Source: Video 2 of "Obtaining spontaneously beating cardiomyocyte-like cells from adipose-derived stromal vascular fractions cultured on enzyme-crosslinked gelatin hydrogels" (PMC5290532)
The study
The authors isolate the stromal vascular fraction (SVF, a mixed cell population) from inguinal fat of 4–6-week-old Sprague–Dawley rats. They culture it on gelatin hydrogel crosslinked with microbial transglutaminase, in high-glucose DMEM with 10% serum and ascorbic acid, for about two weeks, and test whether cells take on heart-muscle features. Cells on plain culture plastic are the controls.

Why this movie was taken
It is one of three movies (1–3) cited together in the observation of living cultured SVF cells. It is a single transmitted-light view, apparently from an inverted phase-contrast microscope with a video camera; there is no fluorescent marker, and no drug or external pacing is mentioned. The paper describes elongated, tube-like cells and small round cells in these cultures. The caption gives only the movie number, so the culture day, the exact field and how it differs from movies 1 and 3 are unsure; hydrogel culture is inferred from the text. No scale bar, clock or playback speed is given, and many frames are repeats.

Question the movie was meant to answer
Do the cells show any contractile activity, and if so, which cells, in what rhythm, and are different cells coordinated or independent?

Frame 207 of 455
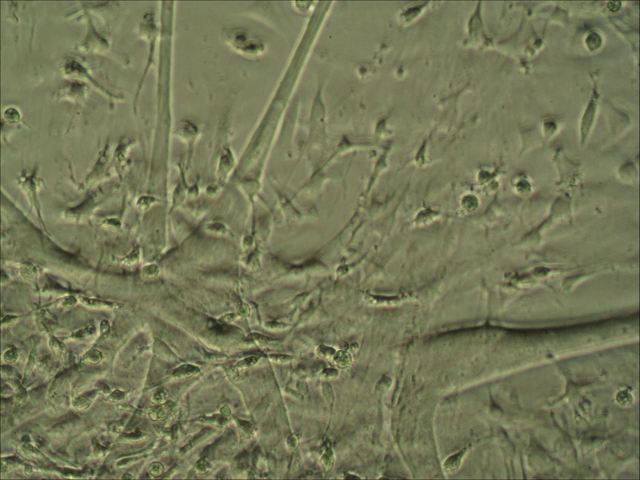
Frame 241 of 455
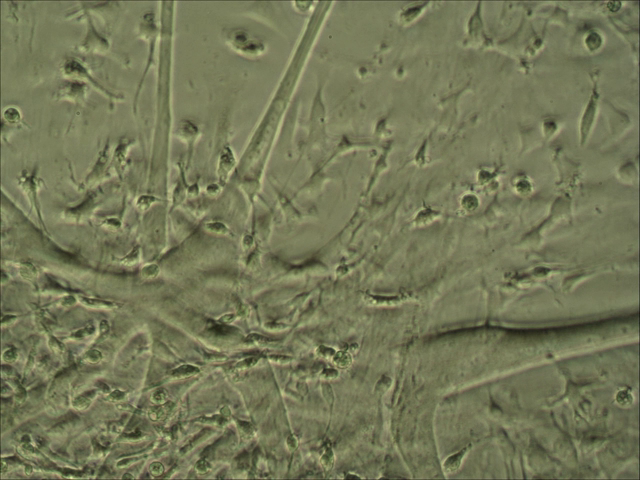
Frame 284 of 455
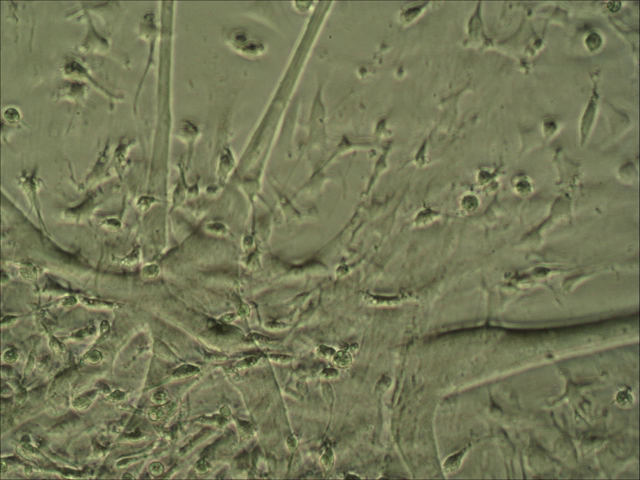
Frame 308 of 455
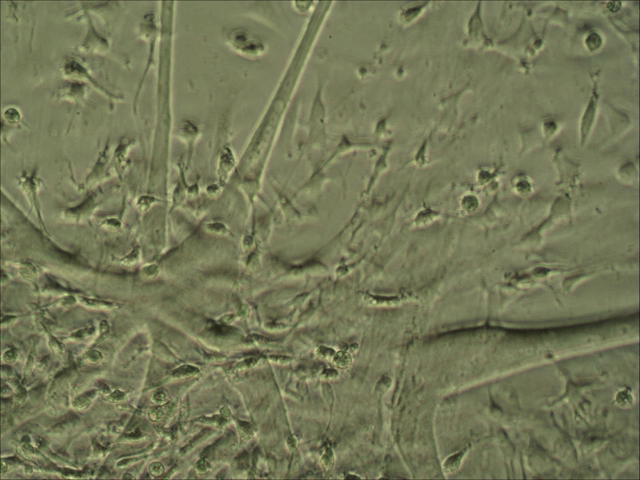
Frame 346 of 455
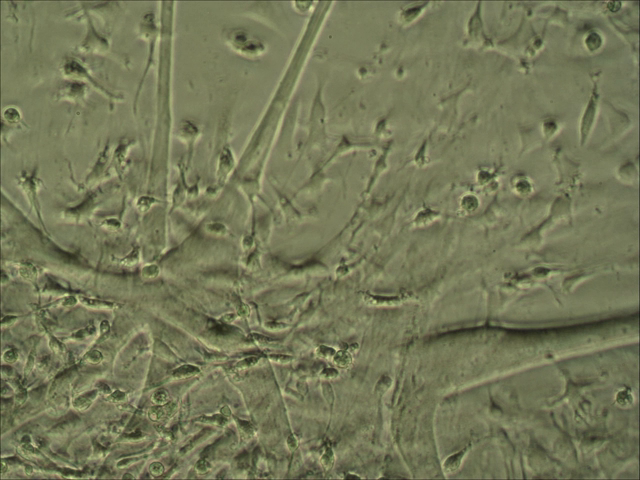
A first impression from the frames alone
Fixed order of movement: a travelling mechanical wave or line-by-line camera readout. In several cycles (clearest around 207–241, 284–308, 346–385 and 433–452) the lower cells sharpen and soften first, then the spindle, then the small round cell nearest the tube. The order never reverses. The notes find that the stage of movement changes evenly down the image and not across it, through different materials alike. A rolling-shutter camera filming a beat nearly as fast as its pictures would record this. A genuine wave running from the crowded layer to the tube would look the same, and would make the crowded layer rather than the tube the starting point.

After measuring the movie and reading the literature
Line-by-line camera likely fakes a slow wave
In one movie the slow wave that seems to climb from the crowded cells to the tube is most likely made by a camera that reads its picture line by line while one patch of tissue moves about once per picture, so it does not show where the beat starts.

The deciding experiment, turning the dish or using a global-shutter camera, cannot be run from these files, and the best replication attempt, timing in Movie 3, failed. What follows rests on Movie 2.

The first reader saw lower cells move first and the round cell at the tube's foot last. That order is real: 24 of 24 successive picture pairs advance in the same sense, with lower rows ahead. The movie holds only 26 large picture changes in 455 frames.

The order follows the image, not the tissue. Motion appears in straight horizontal bands crossing different structures. Two time patterns a quarter-cycle apart hold 94% of block motion, and 263 of 294 moving blocks fit a stage set by row alone. The fit is 0.94 along rows' vertical position and 0.09 across. The method recovers planted waves at any angle.

Readout from top to bottom through the whole picture interval makes a prediction: phase gained down the image equals phase gained between pictures. Down 480 rows it is 1.06-1.07 cycles; between pictures the visible gain is 0.068 cycle over the whole movie, 0.046 (0.024-0.064) between neighbours. The match holds at four event thresholds and the opposite sweep fails. Lower cells would seem to lead because they are recorded later in a beat slightly faster than the camera.

Several results count against this or limit it. Movie 3 has row-locked phase in 50-54 of 58-59 blocks, but its predicted rhythm appears at only one of six thresholds, and a different rhythm is stronger at four. Movie 1 is inconclusive, and Movie 4 is a weak control. In Movie 2 the gradient is tilted by 3 degrees, beyond its bootstrap error, and slopes differ between structures, so a small true delay may sit on top.

I judge readout about 90% likely in Movie 2, and a true wave about 6%. Seen: row-set order and matching time advance. Inferred: the shutter. Untested: the true rate, near 6.6 per second only if playback is 30 frames per second in real time, and whether contraction or vibration drives the patch. The movie therefore gives no support for a beat starting in the crowded layer.

None of the seven figures plots this movie, and the Methods give no shutter or phase-contrast frame rate. The nearest paper opened, PMC13289718, describes the same camera effect. What remains is a caution about one published movie.

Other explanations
1) True travelling mechanical or calcium wave, about 6%. For: bottom leads in 24 of 24 pairs; apparent speed is not absurd; the Movie 3 timing check failed; slopes vary between structures. Against: fronts lie within about 3 degrees of the camera rows through different structures, and row slope equals picture-to-picture gain without a free parameter. 2) Readout plus a small true delay, about 12%, a variant of the best explanation: would explain the tilt and unequal slopes. 3) Codec or screen tearing, about 2%. For: many small codec refreshes exist. Against: these are diffuse, and block phases form a continuous circle. 4) Vibration of a loose sheet seen through the same shutter, about 10%; concerns the motion's source, compatible with readout. For: near-sinusoidal and regular. Against: confined to one patch and its tube. No test here separates it from contraction.

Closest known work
Nearest: PMC13289718 (opened), rolling-shutter distortion from sequential row capture, with a top-to-bottom camera filming an oscillator. Same mechanism; differs in correcting distortion rather than testing an apparent wave in beating cells. PMC7720908 (opened): aliasing when filming a zebrafish heart, and notes rolling-shutter exposure order. PMC9178357 (opened): cilia rates misjudged at low frame rates. PMC7810870 (opened): synchronised contraction in mouse SVF clusters. PMC4206990 (opened): mouse SVF tube cells, partly synchronous beating. PMC9830584 (opened): no match for rolling shutter. Left as new: only that this published movie shows the known effect.

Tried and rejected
Movie 3 timing prediction: not robust, 1 of 6 thresholds; pairwise fit also ambiguous, with poor agreement for gaps of 1 and 5 grid steps (R 0.27, 0.45). In Movie 3 the second tube (8 blocks) fits a row order less well (R 0.79). Movie 1: first analysis dominated by brightness steps; after filtering, overall R 0.79, but kx=0 0.68 and ky=0 0.66 do not favour rows; the boxed network gives R about 0.7 near-vertical with unstable sign and no useful time fit, so inconclusive. Movie 4: a phase slope hardly improves the fit (0.728 against 0.719); its cells are separate clusters, so a weak control. Movie 5: two-mode analysis unsuitable. Codec updates as the source of order: rejected. Searches found no report in beating SVF cells.

